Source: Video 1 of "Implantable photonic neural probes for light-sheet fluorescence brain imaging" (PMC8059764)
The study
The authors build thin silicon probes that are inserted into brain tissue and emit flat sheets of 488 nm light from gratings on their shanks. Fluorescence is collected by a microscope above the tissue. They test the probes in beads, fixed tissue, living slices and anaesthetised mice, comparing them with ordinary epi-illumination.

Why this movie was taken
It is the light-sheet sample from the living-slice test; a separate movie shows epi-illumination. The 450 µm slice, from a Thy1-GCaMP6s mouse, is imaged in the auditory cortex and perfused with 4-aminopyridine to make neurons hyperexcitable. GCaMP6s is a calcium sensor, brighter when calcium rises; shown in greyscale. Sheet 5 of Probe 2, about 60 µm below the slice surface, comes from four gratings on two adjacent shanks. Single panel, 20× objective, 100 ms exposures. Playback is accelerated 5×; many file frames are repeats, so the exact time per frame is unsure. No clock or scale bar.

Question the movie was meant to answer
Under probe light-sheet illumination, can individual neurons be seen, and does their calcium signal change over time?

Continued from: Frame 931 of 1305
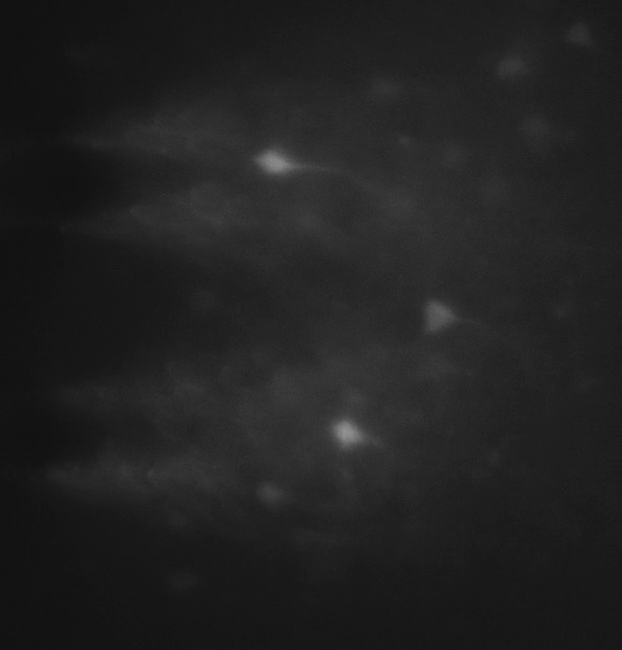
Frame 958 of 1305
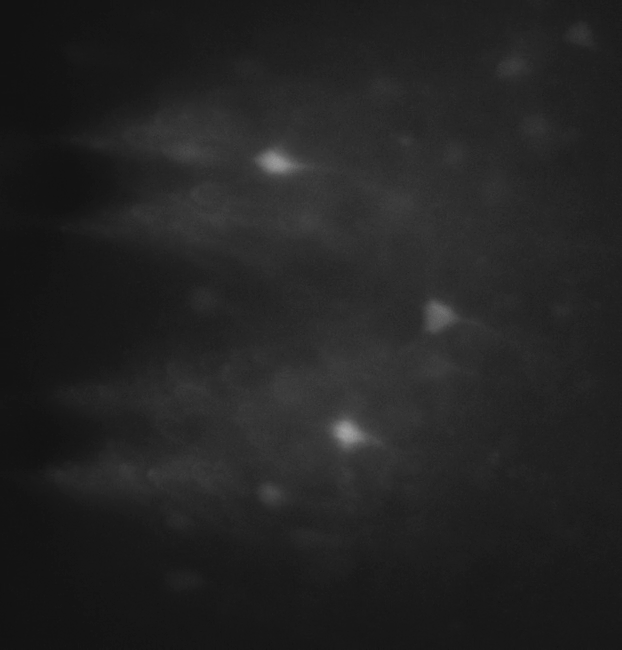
The upper neuron sustains its fourth active episode, but its calcium signal is withdrawing from the dendrite. The soma stays about as bright as before while the far part of the apical process fades gradually, leaving mainly the stretch near the soma. The triangular neuron's process becomes slightly clearer meanwhile, so a general loss of light or sharpness is unlikely. Fewer spikes may be invading the distal dendrite, or its small volume may be clearing calcium faster; this third such sequence strengthens the pattern without separating the two.

The soma on its probe side brightens again near the end, well after this burst began. It has now led, followed or stayed quiet, so it is better seen as loosely co-active than as a trigger.

The small soma just above the lower bright neuron holds at first, then sinks into the neuropil, probably as firing stops. With the soma between the pairs of light paths slightly more distinct and no broad neuropil surge, activity remains asynchronous.

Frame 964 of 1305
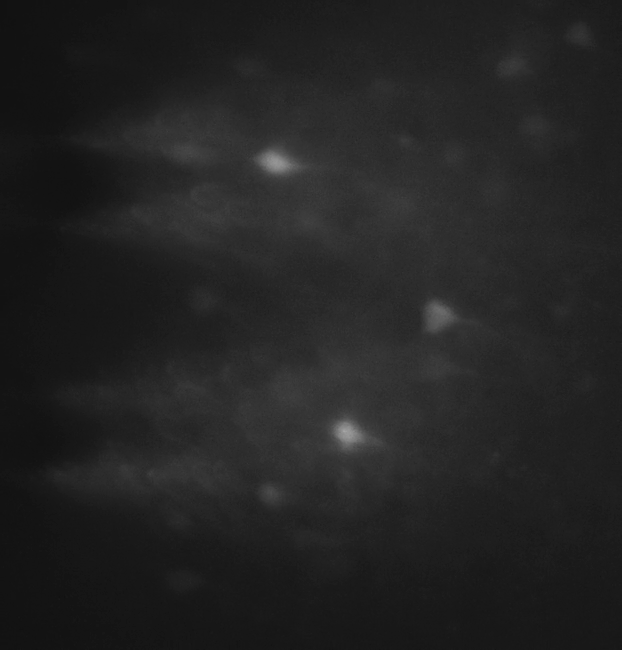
The upper neuron stays in its fourth active episode, its soma still far above neuropil level, so either spiking continues to bring in calcium or GCaMP6s is still holding signal from recent spikes. The soma on its probe side and the one between the pairs of light paths also persist. A faint soma beyond the uppermost light path, on the side away from the other two prominent neurons, becomes distinct in these few frames, probably the start of a small event of its own. The small soma just above the lower bright neuron has not returned and fades further.

Somata and neuropil dim together and recover almost at once. GCaMP6s releases calcium too slowly for so brief a shared dip to be a likely network event, so flicker in light or video encoding fits better.

The upper neuron's apical process stays weaker after the light recovers, while its soma regains nearly all its signal. The dendritic decline of the last note therefore continues, though over so few frames this adds only a little to the case for faster dendritic clearance or failing spike invasion.

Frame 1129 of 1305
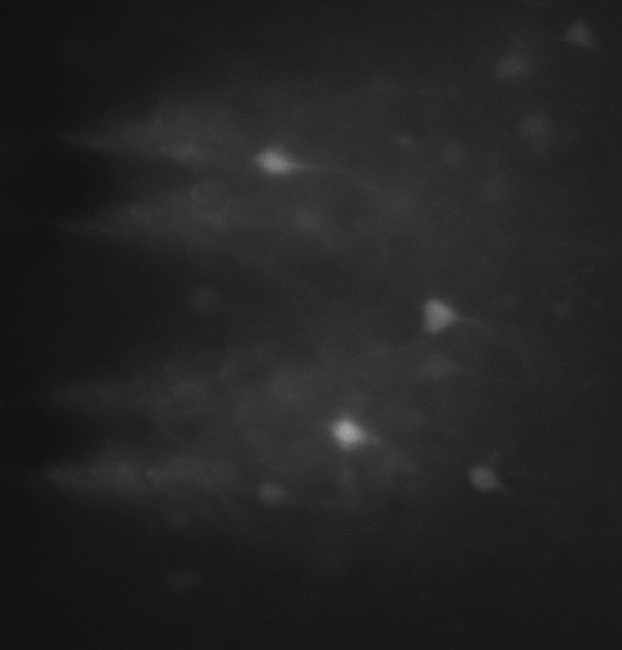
A previously silent neuron joins the activity. Beyond the lower bright neuron, away from the probe, where there was only neuropil, a compact soma with a tapering process lights up within about ten frames late in the interval, then loses nearly half its signal by the end. A burst of spikes probably drove calcium in. In its first moments the process is as clear as the soma. Its crisp outline suggests it lay within the sheet all along, with GCaMP6s too dim at low calcium to reveal it, so visible cells underestimate the labelled population.

The upper neuron meanwhile ends its fourth episode, sinking nearly to neuropil level, and after another short pause starts a fifth. Its apical process again rises ahead of the soma and later weakens while the soma is bright. This recurring order supports early dendritic calcium entry, whether from back-propagating spikes or synaptic input.

The soma between the pairs of light paths fades, then returns just as the new neuron lights up, which may be coincidence. The small soma above the lower bright neuron returns and fades once more. The triangular and lower bright neurons mostly hold, and neuropil shows no surge, so recruitment of the new cell remains local rather than a network discharge.

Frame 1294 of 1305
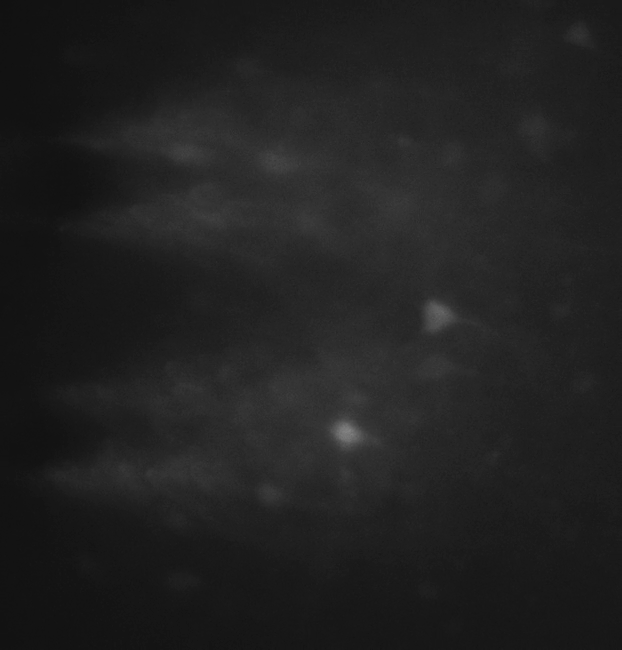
The newly recruited neuron proves to be a brief burster: its soma keeps dimming and sinks into the neuropil within about the first half of the interval, as expected when firing stops and calcium is cleared. That return to invisibility supports the idea that quiet labelled cells go unseen. The upper neuron stays lit far longer with the same sensor, so its plateaus probably reflect continued firing more than slow GCaMP6s release.

The upper neuron ends its fifth episode in the familiar way, declining slowly and then dropping near neuropil level, with its process lost. The final drop is faster than the brief burster's fade, which confirms that its sensor can release calcium much more quickly than the plateau lasts. The soma on its probe side brightens just before this drop and stays distinct, so the two cells are at best loosely co-active.

The nearer of the two brightest far somata and the soma between the pairs of light paths fade, while the small soma above the lower bright neuron returns. The triangular and lower bright neurons hold until late, then each lose about a quarter of their signal; neuropil falls by less, so calcium probably drops in both. In the last moments a faint soma beyond the uppermost light path starts to brighten. Individual neurons change independently, without a network-wide discharge.

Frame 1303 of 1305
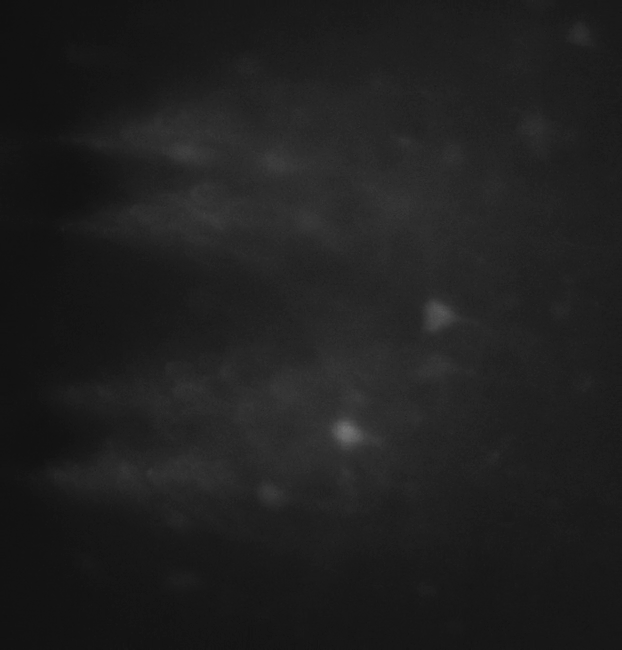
The network closes with its pattern almost unchanged. The upper neuron stays near neuropil level without a sixth episode, its residual soma signal slightly fainter, as expected if calcium is still clearing and GCaMP6s is still releasing it. The faint soma beyond the uppermost light path that had just brightened stays visible, so small local events continue. The soma on the upper neuron's probe side, the triangular and lower bright neurons and the small soma above the latter all persist. Slight dimming shared by somata and neuropil, even in the gap between the two pairs of light paths, fits flicker in light or video encoding better than a synchronous fall in calcium.

Across the movie, individual neurons are visible and their calcium changes independently: the upper cell cycles through five long episodes, several fainter somata switch on and off in long episodes of their own, another cell flares once, and the triangular and lower bright cells rise and fall slowly without going dark. Differences in excitability and synaptic input probably underlie this diversity. Without a pre-drug recording, 4-aminopyridine's contribution stays unresolved, and no network-wide discharge was seen, although the declining neuropil at the start could have followed one.

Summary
Cortical neurons here work as individually excitable units within a shared network. Spikes admit calcium, GCaMP6s reports it, and pumps and exchangers clear it. 4-aminopyridine should prolong spikes and boost transmitter release. With no clock, times are file frames.

Over frames 1–28, neuropil and most somata dimmed together, perhaps the end of a shared discharge, though bleaching or settling light also fits. Already in that period, and throughout afterwards, faint somata rose and fell at different times. The upper neuron showed five long high-calcium episodes: lit at the start, re-lit near frames 330, 600, 895 and 1050, and near neuropil level by 1294. Its first two pauses lasted almost 100 frames and the next two about 60. It was not alone: the soma on its probe side and the one between the pairs of light paths each cycled through about six long episodes, out of step with it. Another neuron, beyond the lower bright one, flared near frame 1090 and was gone by about 1230.

The triangular and lower bright neurons never went dark but rose and fell slowly, the triangular one by a third or more, with little change in neuropil. It also ended much dimmer than it began. Brief dips shared by the whole tissue were probably flicker of the probe light: the companion epi-illuminated movie of the same field has none. No network-wide discharge was seen after the opening decline.

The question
Individual neurons can be seen, and their calcium signals change; the movie answers both parts clearly. Frame 1 shows distinct somata with tapering processes. The upper neuron is bright at 118, 373 and 931 but nearly lost at 1303, while the triangular and lower neurons remain visible. Its fade by 256 and return by 370 rule out bleaching as the cause. The companion movie shows the upper, triangular and lower neurons varying too, so the changes are not products of the light sheet.

The movie does not show spike counts or event durations in seconds. Without an untreated recording it cannot show 4-aminopyridine's effect, and separately scaled displays do not allow a fair measure of the light sheet's advantage.

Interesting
1. Several neurons repeat long episodes that end abruptly; the upper one's soma usually declines slowly first. They may fire in sustained bouts until adaptation or falling input stops them. The pattern is clear; the mechanism is uncertain. Patch recording during imaging, with synaptic blockers and drug washout, would separate intrinsic bursting from network drive.

2. The upper neuron's apical process reached half its peak about five to eight frames before the soma at all four observed onsets, and fell well before the soma each time. Back-propagating spikes or synaptic input may load the thin dendrite early, and it may clear calcium faster or lose spikes as firing slows. GCaMP6s kinetics are also slower in the soma than in dendrites of other cortical pyramidal cells (PMC6974354). I am confident of the order but not the cause. Faster dendritic imaging with somatic recording would test this.

3. The triangular and lower neurons stay bright yet fluctuate slowly, and partly together, whereas the brief burster was invisible when quiet. They may fire almost continuously, with high expression or a raised resting calcium adding a steady floor. Their partial agreement could be shared input or shared optics. Confidence is low. Recording from both cells, adding a calcium-independent marker and a viability dye, and checking for sensor in the nucleus would distinguish these.

